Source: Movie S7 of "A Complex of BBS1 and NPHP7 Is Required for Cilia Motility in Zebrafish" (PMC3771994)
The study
The authors use injected antisense morpholinos to knock down bbs1, nphp7.2 or both in zebrafish embryos. These genes are related to human genes mutated in Bardet-Biedl syndrome and nephronophthisis. They then examine the embryos, including the cilia of the pronephros (embryonic kidney).

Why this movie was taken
It is one of a set filmed at different positions along the pronephric tubule in control and knockdown embryos. This one shows the anterior part of the tubule in an nphp7.2 morphant (0.2 mM morpholino; p53 morpholino co-injected) at 55 hours post-fertilization. The Tg(βact:Arl13b-GFP) line labels cilia with GFP, shown here in grey. The live embryo was mounted in agarose and treated with BDM to remove interfering signal from blood flow. Single panel, confocal, 25× objective, 30 frames per second, replayed in real time; 60 frames. No clock is printed. Scale bar 10 µm. The paper does not state which way the embryo faces in the frame.

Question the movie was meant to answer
Do the cilia in this part of the tubule move, and if so, how?

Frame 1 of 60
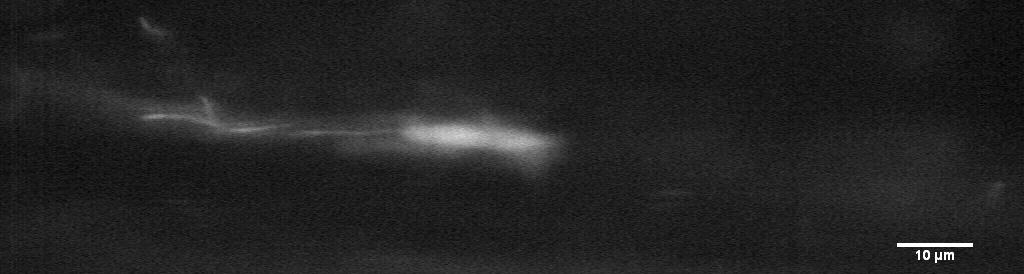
The pronephric tubule is the embryo's kidney duct, where multiciliated cells, each bearing a tuft of motile cilia, sit among transporting cells that earlier studies gave a single cilium (PMC1781496) and a later one found without cilia in the proximal straight tubule (PMC7112233). In normal embryos, axonemal dyneins bend the motile cilia many times per second, helping drive filtrate toward the cloaca. Arl13b-GFP marks the ciliary membrane, so cilia show while cell bodies and the tubule wall stay dark. Here nphp7.2, related to human NPHP7 (GLIS2, a transcription factor), is knocked down, and the question is whether the anterior cilia still beat. BDM stops heart and muscle by inhibiting myosin, so it should spare dynein-driven beating.

Cilia clearly still form in this morphant. A dense bundle about 20 µm long lies along the tubule axis, probably the tuft of one or more multiciliated cells. Thin cilia continue from one end for about 35 µm, perhaps several overlapping, and one short cilium projects sideways from this strand. Short, separate cilia farther away probably belong to other cells or tissues. The individual strands are sharp while the bundle is diffuse, which could mean fast beating within the exposure, or just crowding and defocus. One frame cannot establish motility; later frames must show whether the bundle changes shape.

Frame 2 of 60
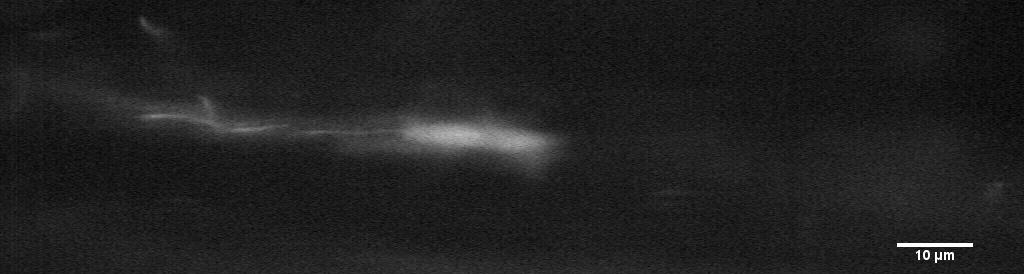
The cilia show no clear beat over this single 33 ms interval. The dense bundle keeps its length, its outline and the splayed fringe at the end away from the thin strands. Its Arl13b-GFP signal is about a tenth dimmer, but the fringe and the thin cilia fade by the same proportion, so GFP is probably bleaching, or the illumination settling, in all cilia at once; this is no sign of cilia moving within the tuft.

The thin cilia and the short side-projecting cilium hold the same curves and stay sharp, so they are probably still or moving very little, at least in this plane. The bundle is harder to judge, because no single cilium resolves inside it. In normal zebrafish, pronephric cilia beat at roughly 20 Hz or more, so one frame interval spans most of a cycle. Cilia in this study's control anterior tubule visibly change their curves from one frame to the next at the same display rate, so the bundle's unchanged outline already leans against normal, wide beating. One step is too little to call it paralysed; repeated changes in its shape or fringe would show beating.

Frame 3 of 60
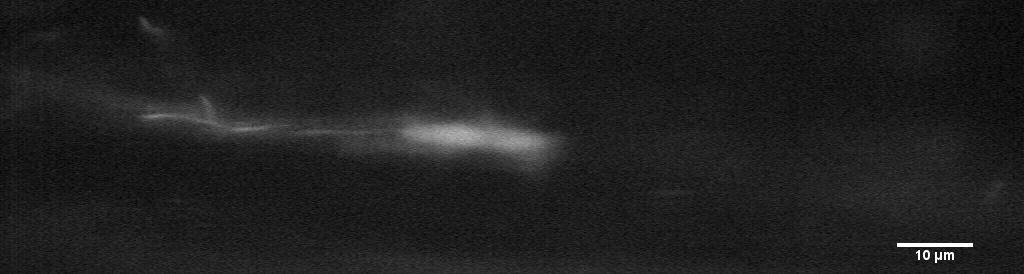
The cilia again show no clear beat, now across about 67 ms in total. In the dense bundle, the Arl13b-GFP signal peaks in the same place along its length and the outline holds. The splayed end fades slightly, but in step with the rest of the bundle and the thin cilia, so this is continued bleaching or settling illumination rather than a stroke.

The thin cilia are more informative. They keep the same bends and stay sharp through a third exposure, as does the short side-projecting cilium. A cilium sweeping at the roughly 20 Hz or more known from normal pronephros should smear or change its curve between frames, unless sampling happened to catch similar phases. These cilia are therefore probably immotile or nearly so, though a slow or occasional twitch could still appear later. For the bundle, crowding and defocus could hide small movements of individual cilia, so its motility remains open.

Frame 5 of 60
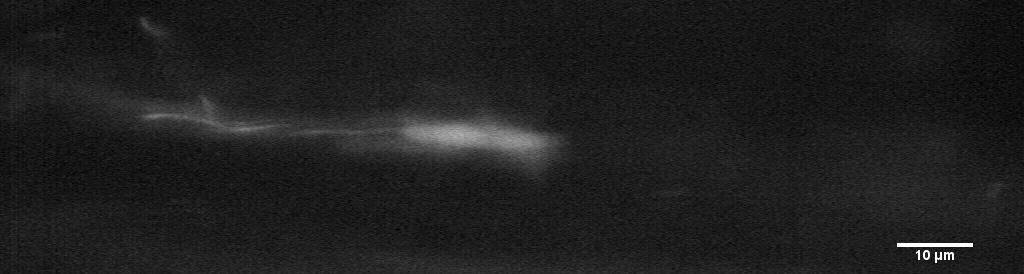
The tuft and the thin cilia still show no beat after about 133 ms, which would span two or more cycles at the normal pronephric rate. The dense bundle keeps its outline, its splayed end and the place where its Arl13b-GFP signal peaks. It goes on dimming slightly, in proportion with the thin cilia, so GFP is probably still bleaching and the tuft's cilia have not rearranged.

The faint thin cilium nearest the bundle is the best place to look for a twitch, since its sharp line would show a small bend. Its line looks slightly sloped here, but it stays within about 0.1 µm of where it lay at frame 3, and the rest of the strand has shifted a little the same way. That fits a slight movement of the whole tissue, and gives no sign of dynein bending this cilium. Farther along, the thin cilia and the side-projecting cilium keep their bends, so "immotile or nearly so" still fits all the thin cilia. The tuft, where single cilia do not resolve, remains less certain.

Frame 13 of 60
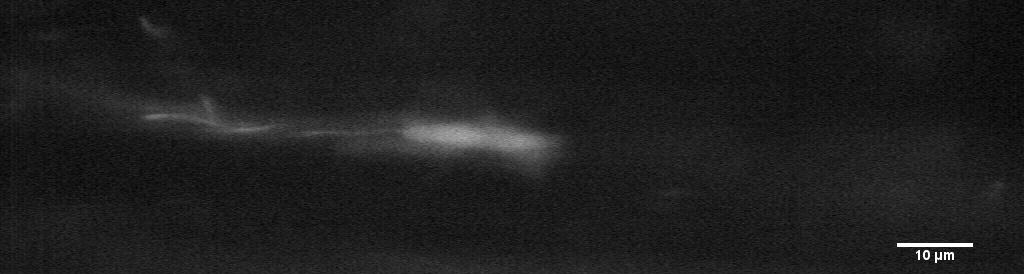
The cilia on the thin strand still do not beat, now about 400 ms into the movie, time for roughly eight cycles at the normal pronephric rate. They and the side-projecting cilium keep the same bends, and no wave travels along them. Repeated sampling at one beat phase is now an unlikely explanation, so they are probably immotile or nearly so. The cilium beside the bundle makes no stroke of its own; the strand and tuft have shifted sideways together by about 0.1 µm or less, which fits slight movement of the tissue rather than bending cilia.

The tuft is harder to read because its cilia overlap. Its body stays in place, and the splayed fringe keeps the same share of the tuft's Arl13b-GFP signal to within a few percent, with no sweep. Because Arl13b marks ciliary membrane, not dynein, these frames cannot tell whether stillness here reflects a motor or axoneme defect, crowding, or a secondary effect of the knockdown. In the study's control embryo, cilia at this level of the tubule beat vigorously, so stillness is not the normal state here.

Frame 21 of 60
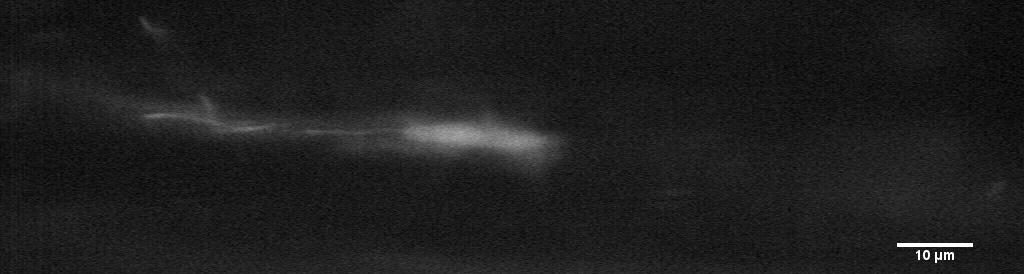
The thin cilia remain still through about 670 ms, so the stillness at this level of the tubule is sustained. They and the side-projecting cilium keep their bends and attachment to the strand, with no slow bend or occasional twitch. The segment beside the tuft looks slightly wavier now, but the change is no larger than the noise and does not return as a stroke would.

The tuft also holds its body, its two Arl13b-GFP maxima and its faint splayed fringe, with no sweep or travelling wave. This argues against large, slow or irregular strokes. Fast beating of normal width is also unlikely, because the cilia of the study's control tubule visibly change shape from frame to frame at the same display rate. Only very small strokes could still hide among the overlapping cilia, so paralysis is most directly supported for the strand, where each line is sharp. If the strand's cilia are normally motile, their stillness would probably leave them contributing little to moving filtrate here, but fluid flow itself is not visible.

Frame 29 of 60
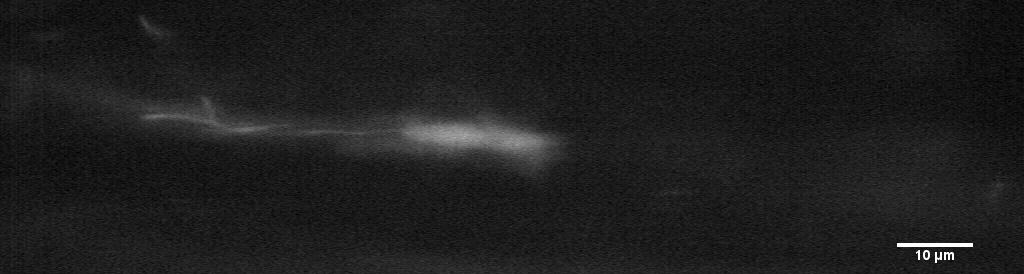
The cilia did not visibly change what they are doing, and almost a second (about 930 ms) has now passed with no resolvable stroke, time for some 18 or more cycles at the normal pronephric rate. The thin cilia and the side-projecting cilium keep their bends. The strand and tuft do drift sideways together, but by less than 0.1 µm, too little and too uniform for ciliary strokes. This is probably slight movement of the tissue, with no sign of a heartbeat-driven pulse or of fluid bending the cilia.

The tuft keeps its two Arl13b-GFP maxima and its splayed fringe, whose small brightness changes have no direction. No single cilium resolves inside the tuft, though, even while the neighbouring thin cilia are sharp. Crowding or a slightly different focal depth explains that better than beating blurred within each exposure, because normally beating cilia in the control tubule still appear as distinct, changing curves at this display rate. Fast strokes that stay very small remain possible.

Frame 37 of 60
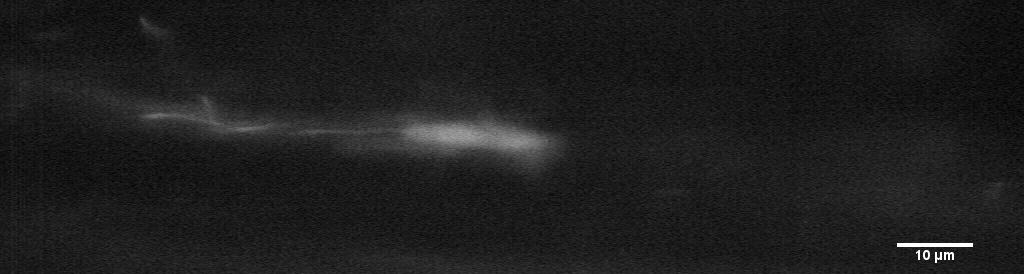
The cilia stay still through about 1.2 s, so this part of the tubule shows neither beating nor an occasional burst of beating. The thin cilia and the side-projecting cilium keep their bends and sharpness, which still fits immotile or nearly immotile axonemes. Between about 1.0 and 1.1 s every cilium, including one lying apart from the strand, shifts about 0.1 µm the same way, so the tissue probably moved slightly and carried them along.

The tuft also keeps its outline, its two Arl13b-GFP maxima and its diffuse fringe; the faint changes at its edges come and go within the noise. At about 20 Hz, each frame would catch a different two-thirds of a cycle, so wide strokes by cilia beating together should make the fringe alternate over successive frames. No such pattern appears, which makes coordinated, wide beating at that rate unlikely. Very small or thoroughly unsynchronised strokes could still average out among the crowded cilia, so paralysis of the tuft is probable but not shown. The knockdown is a likely cause, since control cilia at this level beat, but one embryo cannot prove it.

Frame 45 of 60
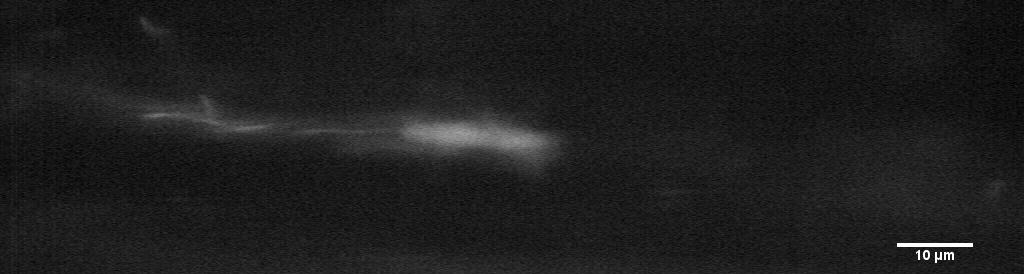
The cilia did not visibly change over this interval, so the stillness now extends to nearly 1.5 s, about 29 cycles at the normal pronephric rate. The thin cilia and the side-projecting cilium keep their bends. Their sharpness matters as much as their position, because a cilium beating in step with the camera could look fixed but would still smear during the exposure. They are therefore probably immotile or nearly so.

The tuft keeps its two Arl13b-GFP maxima and stable outline, and its fringe varies only within the noise. Averaging over most of a 20 Hz cycle would weaken a stroke's signal without erasing it, so strokes of normal width should still make the tuft fluctuate. Beating locked to the camera near 30 Hz could repeat almost identically in each frame, but it is unlikely that many cilia would hold that rate so exactly. The tuft is therefore probably not beating normally, while strokes too small to displace its outline by about 0.1 µm remain possible.

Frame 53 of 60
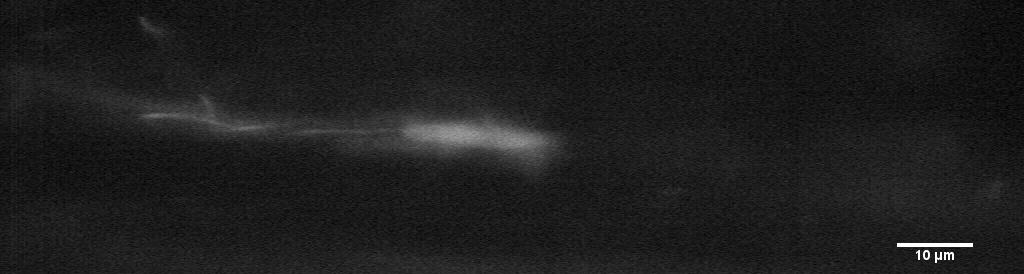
The cilia still do not beat, and the stillness now reaches about 1.7 s, roughly 35 cycles at the normal pronephric rate. The one movement is shared: near 1.6 s all the cilia, including one lying apart from the strand, jump about 0.1 µm sideways together and return within roughly a tenth of a second. Cilia beating on their own would not move as one, so the embryo probably shifted slightly. Through it the thin cilia and the side-projecting cilium stay sharp and keep their bends. In normal 24-hour embryos carrying this reporter, all cilia of the proximal straight tubule were motile (PMC7112233), so stillness would be unexpected for cilia that lie in the lumen.

The tuft keeps its two Arl13b-GFP maxima, and its fringe varies only within the noise. The thin cilium meeting its edge offers a weak, indirect test: strong beating by the tuft should stir the nearby fluid and shake this cilium, yet it moves only with its neighbours. That slightly favours a still or weakly beating tuft, although a stiff cilium, or one lying against the wall, might not respond. Very small strokes within the tuft remain possible.

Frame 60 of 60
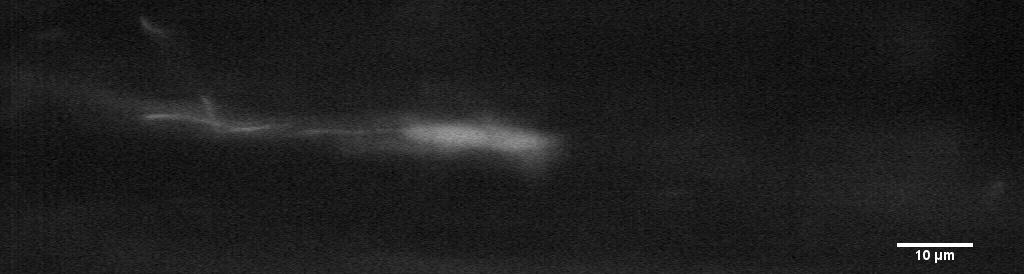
The cilia finish the movie as they began, with no resolvable beat in about 2 s, or roughly 39 cycles at the normal pronephric rate. The thin cilia and the side-projecting cilium still hold their bends and stay sharp, so they are probably immotile or nearly so. The tuft keeps its two Arl13b-GFP maxima, and its fringe varies only within the noise. Side-to-side strokes of the tuft wider than about 0.1 µm should have shown, so it is not beating as control tufts do; smaller strokes are not excluded.

This part of the morphant tubule therefore has cilia that were built and carry Arl13b in their membrane, yet show no movement of their own. That would fit a failure of motility rather than of cilium formation, perhaps through missing dynein arms or a disturbed axoneme; a secondary effect of a blocked or distended tubule is also possible. The movie cannot separate these. In the same study, control cilia at this level beat vigorously, and a second morphant at this dose beats only in patches, which supports a knockdown effect. Each is still one embryo, so blaming nphp7.2 loss needs more embryos and ideally rescue.

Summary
In the normal pronephros, dynein-driven bending of motile cilia helps move filtrate toward the cloaca, so both cilium assembly and motor activity matter. In this nphp7.2 morphant, cilia have formed and carry Arl13b-GFP. A dense tuft about 20 µm long, probably from one or more multiciliated cells, lies along the tubule axis, with a strand of thin cilia continuing from one end. From 0 to about 2 s (frames 1 to 60), the strand and its side-projecting cilium keep the same bends, with no travelling wave and no twitch. The tuft keeps its outline, and its splayed fringe holds a steady share of the signal. All cilia fade together, fastest in the first frames, which is probably bleaching or settling illumination, and all shift together by 0.2 µm or less, including a brief jump near 1.6 s; cilia apart from the strand shift too, so the tissue probably moved. Two seconds would span roughly 39 cycles at the 20 Hz or more reported for normal pronephros. The strand's cilia are therefore probably immotile or nearly so, and the tuft does not beat normally, although strokes below about 0.1 µm could be hidden among its overlapping cilia.

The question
The cilia show no movement of their own, so there is no beat pattern to describe. The thin cilia hold the same bends in frames 1, 21, 45 and 60, and stay sharp enough that wide beating during the exposures is unlikely. For the tuft, no frame-to-frame fluctuation rises clearly above the noise, although side-to-side strokes of about 0.1 µm should have shown. The display rate is not the reason: in the study's control embryo, anterior cilia change their curves in successive frames. A second anterior movie at the same nphp7.2 morpholino dose shows beating only in patches, and the middle tubule of a lower-dose morphant beats actively. These comparisons support impaired motility after nphp7.2 knockdown, but each is a single embryo, and rescue would be needed to assign the cause. Fluid flow is not visible.

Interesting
First, the thin cilia stay curved while still. Dynein locked in a bent state could do this, as could confinement by the wall or passive bending in a mainly motorless axoneme. I am sure of the bends, not the cause. Electron microscopy and dynein-arm staining, plus reactivating demembranated cilia with ATP, would help separate these.

Second, the strand spans about 35 µm, longer than I would expect for one pronephric cilium. Its signal rises and falls in three stretches of roughly 8 to 14 µm, so successive overlapping cilia are more likely than one elongated cilium. The reporter itself could add some length, because Arl13b overexpression lengthens cilia in zebrafish Kupffer's vesicle without changing beat frequency (PMC5383854). Mosaic Arl13b-GFP labelling, or acetylated tubulin with basal-body staining in three dimensions, would settle it.

Third, the tuft lies along the tubule and splays at one end despite showing no beat. Its orientation may not need ongoing strong beating, or may have been set before beating failed; the narrow lumen could also simply align it. This is speculative. Basal-foot orientation and earlier high-speed movies, with tracer injection to measure flow, would test it.

